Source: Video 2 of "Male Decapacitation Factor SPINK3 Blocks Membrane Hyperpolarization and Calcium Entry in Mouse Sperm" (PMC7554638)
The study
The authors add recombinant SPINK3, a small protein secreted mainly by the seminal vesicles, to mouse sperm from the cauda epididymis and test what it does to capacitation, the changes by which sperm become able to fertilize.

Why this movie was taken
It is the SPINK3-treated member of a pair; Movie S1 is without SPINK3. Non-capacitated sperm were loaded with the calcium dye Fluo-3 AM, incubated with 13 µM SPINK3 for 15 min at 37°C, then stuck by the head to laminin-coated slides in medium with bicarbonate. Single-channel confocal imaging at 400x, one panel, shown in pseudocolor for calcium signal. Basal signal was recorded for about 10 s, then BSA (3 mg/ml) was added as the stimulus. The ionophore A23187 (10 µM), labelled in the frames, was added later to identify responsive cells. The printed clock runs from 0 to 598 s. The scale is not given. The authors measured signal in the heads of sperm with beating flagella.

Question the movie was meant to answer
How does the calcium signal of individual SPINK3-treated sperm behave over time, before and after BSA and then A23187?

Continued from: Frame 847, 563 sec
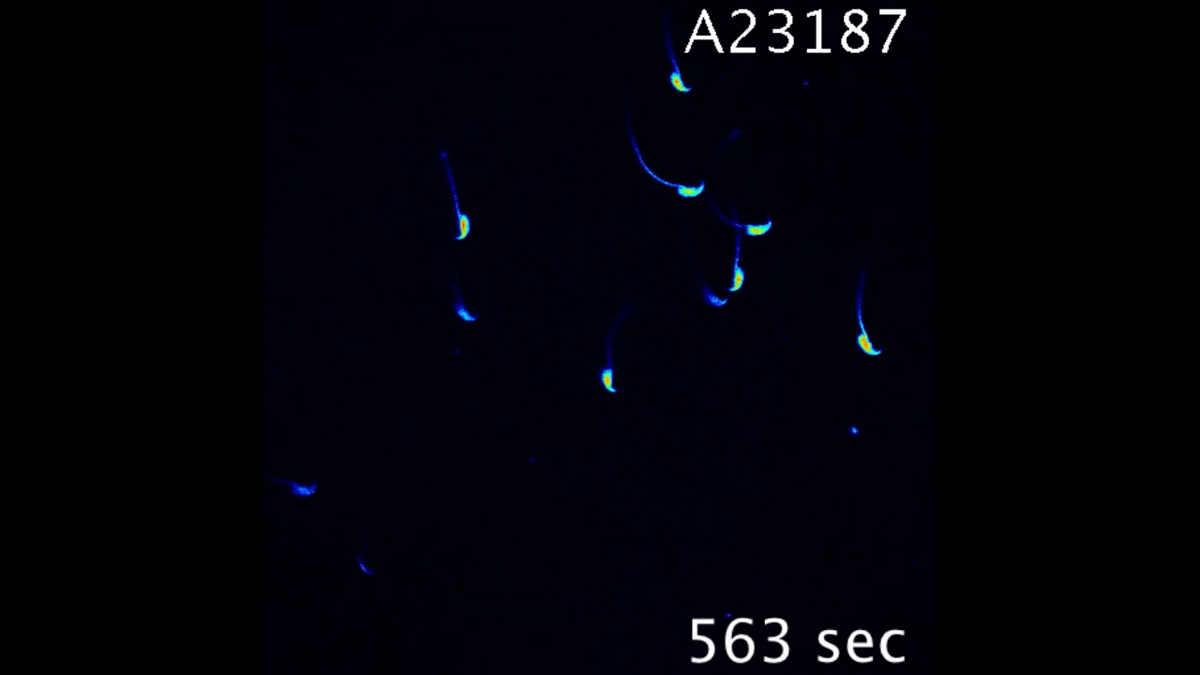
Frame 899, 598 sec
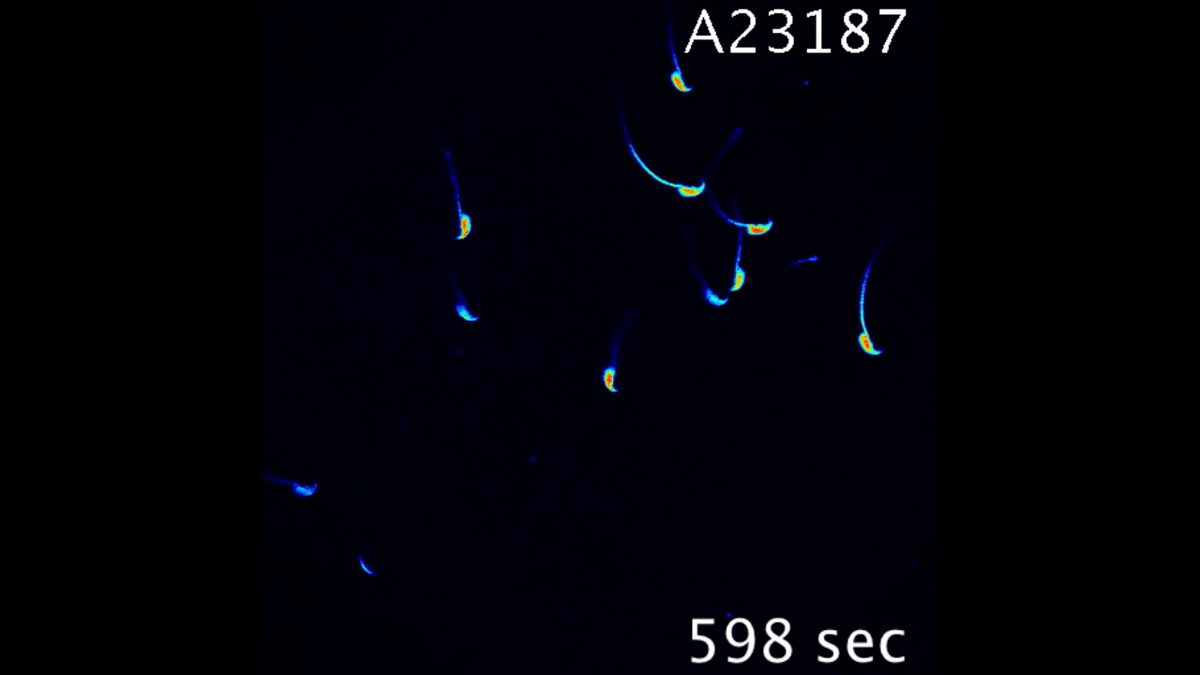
A23187 keeps filling the attached sperm with calcium, now in a slower phase after the fast rise of 556-560 s. The central arched sperm, the arched cell beside the strong one and the central weak sperm gain further head Fluo-3 signal, mostly by 580-586 s, and none falls back by 598 s. Sustained ionophore entry is probably outpacing export by the plasma-membrane pumps. Flagella strengthen too, clearest in the central arched sperm and the raised-plateau sperm, as expected if calcium enters along the whole membrane, though small focus shifts contribute.

The uppermost strong head recovers from its dip and passes its pre-ionophore level, and the raised-plateau head edges upward, so my ceiling explanation was overstated. Neither original strong head regains its level at the start of the movie, so dye loss, bleaching or focus has probably cost them signal. The fairly strong, far-side, lowest and below-strong cells also rise, from low levels.

Overall, after BSA one originally attached sperm made a late, lasting rise and another a small transient, while at least two quiet ones responded only to A23187. In the untreated companion movie nearly all heads rise within about a minute of BSA. The contrast supports SPINK3 restraint, but it compares two fields and lacks proof that these cells were motile.

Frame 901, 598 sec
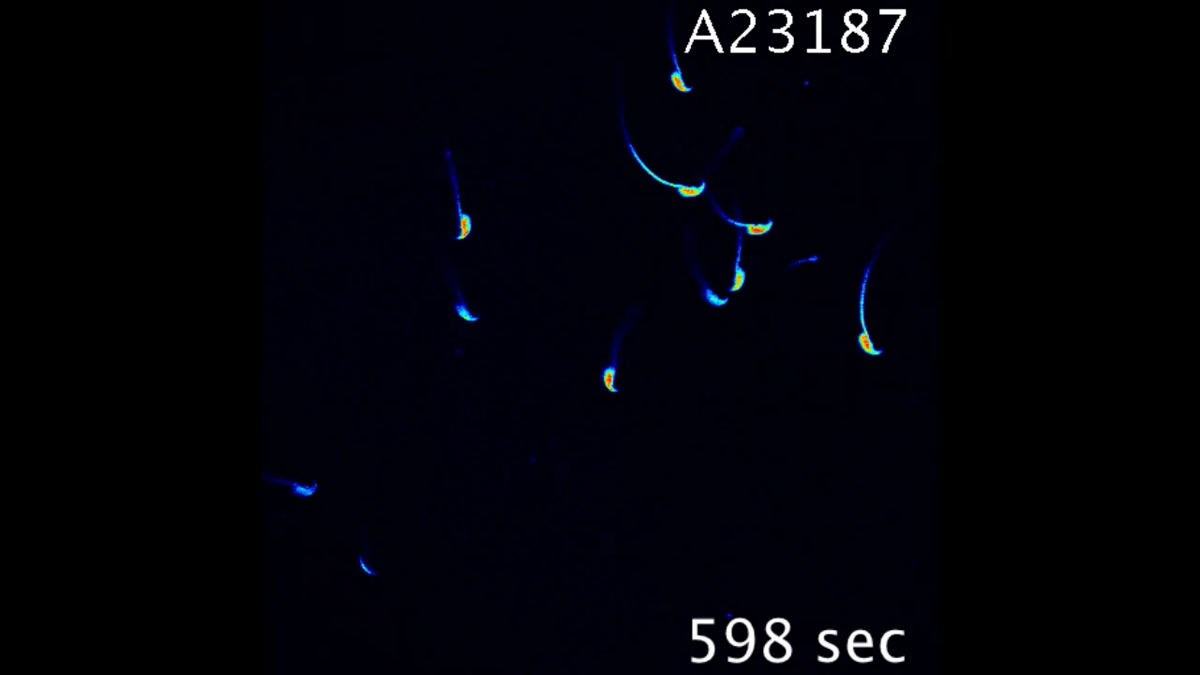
The sperm end the recording calcium-loaded, with no visible further change: the printed clock has not advanced, and every attached head and flagellum keeps its Fluo-3 level and position within flicker. The ionophore-filled heads are not seen to recover, but this interval is too short to show whether calcium has truly plateaued or is still creeping upward.

The tails hold the same curves, so no beating is visible. That stillness cannot be used to judge which cells were motile earlier, because in other work A23187 itself stops mouse sperm, reversibly, while it raises calcium (PMC5024339). The heads that stay weak even now probably carry little dye or lie partly out of focus, so their silence after BSA is weaker evidence of SPINK3 restraint than that of the two quiet sperm, the central arched and the central weak one, that responded strongly to the ionophore.

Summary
Mouse sperm set cytosolic calcium by balancing entry, largely through flagellar CatSper channels, against pump export. In other work, albumin evokes a CATSPER1-dependent rise that starts in the tail and reaches nearly all heads within 20 s, apparently without needing cholesterol removal (PMC2775032), while SPINK3 limits calcium uptake. Here, SPINK3-treated sperm began with stable but unequal head Fluo-3 signals (0-11 s). BSA addition swung tails and pivoted heads at about 13-20 s. One arched weak sperm then gave a small transient, peaking at about 37-50 s and nearly gone by 122 s. The other attached heads showed no early rise clear of focus effects; the strong heads slowly dimmed over later minutes, and the lowest weak head lost most of its signal early. One arched sperm at the edge of the group climbed from weak to strong between about 149 and 240 s and held that level. A23187 first moved tails again (551-555 s), then three weak heads rose sharply together at 556-560 s and gained more by 586 s. They stayed high at 598 s, as expected if ionophore entry outpaces export. The newcomer and the late arrival lack in-focus baselines, so their appearance is not a response.

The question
The movie answers this well for individual cells. They kept steady, different baselines (0-11 s). After BSA, one attached cell made a small transient (compare 20, 40 and 122 s), one made a slow, sustained rise (149-240 s; compare 73 and 380 s), and the others showed no clear response. A23187 then raised the central arched and central weak sperm strongly (553 versus 598 s), so they held usable dye and their silence was real; it also raised the transient cell far above its earlier peak. Weaker cells are less informative. In the untreated companion movie, 26 of 28 measured heads rose, starting about 10 s after BSA and staying up for minutes. The contrast supports SPINK3 restraining the fast BSA-evoked entry. It remains one field against another, with different resting signals, so attribution needs replicates. Nor are the authors' motile cells identifiable, because no sustained beating was clearly resolved.

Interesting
1. The two strong resting heads start at or slightly above the final level of the ionophore-filled heads, then dim by roughly a sixth on the display scale and do not regain their start with A23187. No attached head in the untreated field matched them at rest. If dye loading is similar, they already held high calcium, perhaps from spontaneous capacitation or decline. Moderate confidence. Test with minimum/maximum calibration or lifetime imaging, plus viability and acrosome markers.

2. The arched edge sperm rises more than two minutes after BSA and holds a plateau. Late second rises occur in other work even without CATSPER1 (PMC2775032), so this need not be escape from SPINK3; failing calcium export is another possibility. High confidence in the rise, low in its cause. Test with CatSper-null sperm or an inhibitor, a viability dye and fast flagellar imaging.

3. The small transient in the arched weak sperm has the timing of the untreated response but is brief and weak, as if entry were only partly blocked or export quickly won. Moderate confidence that it is calcium, because slow focus drift follows the same addition. Test with a SPINK3 dose series and a calcium-insensitive reference dye.

4. The lowest weak head loses over half its signal within two minutes of BSA, and the fairly strong head fades more slowly; neither regains its start with A23187. Dye leak, bleaching or tilt may explain this better than calcium export. Low to moderate confidence. Test with a reference dye, z-stacks and lower illumination.

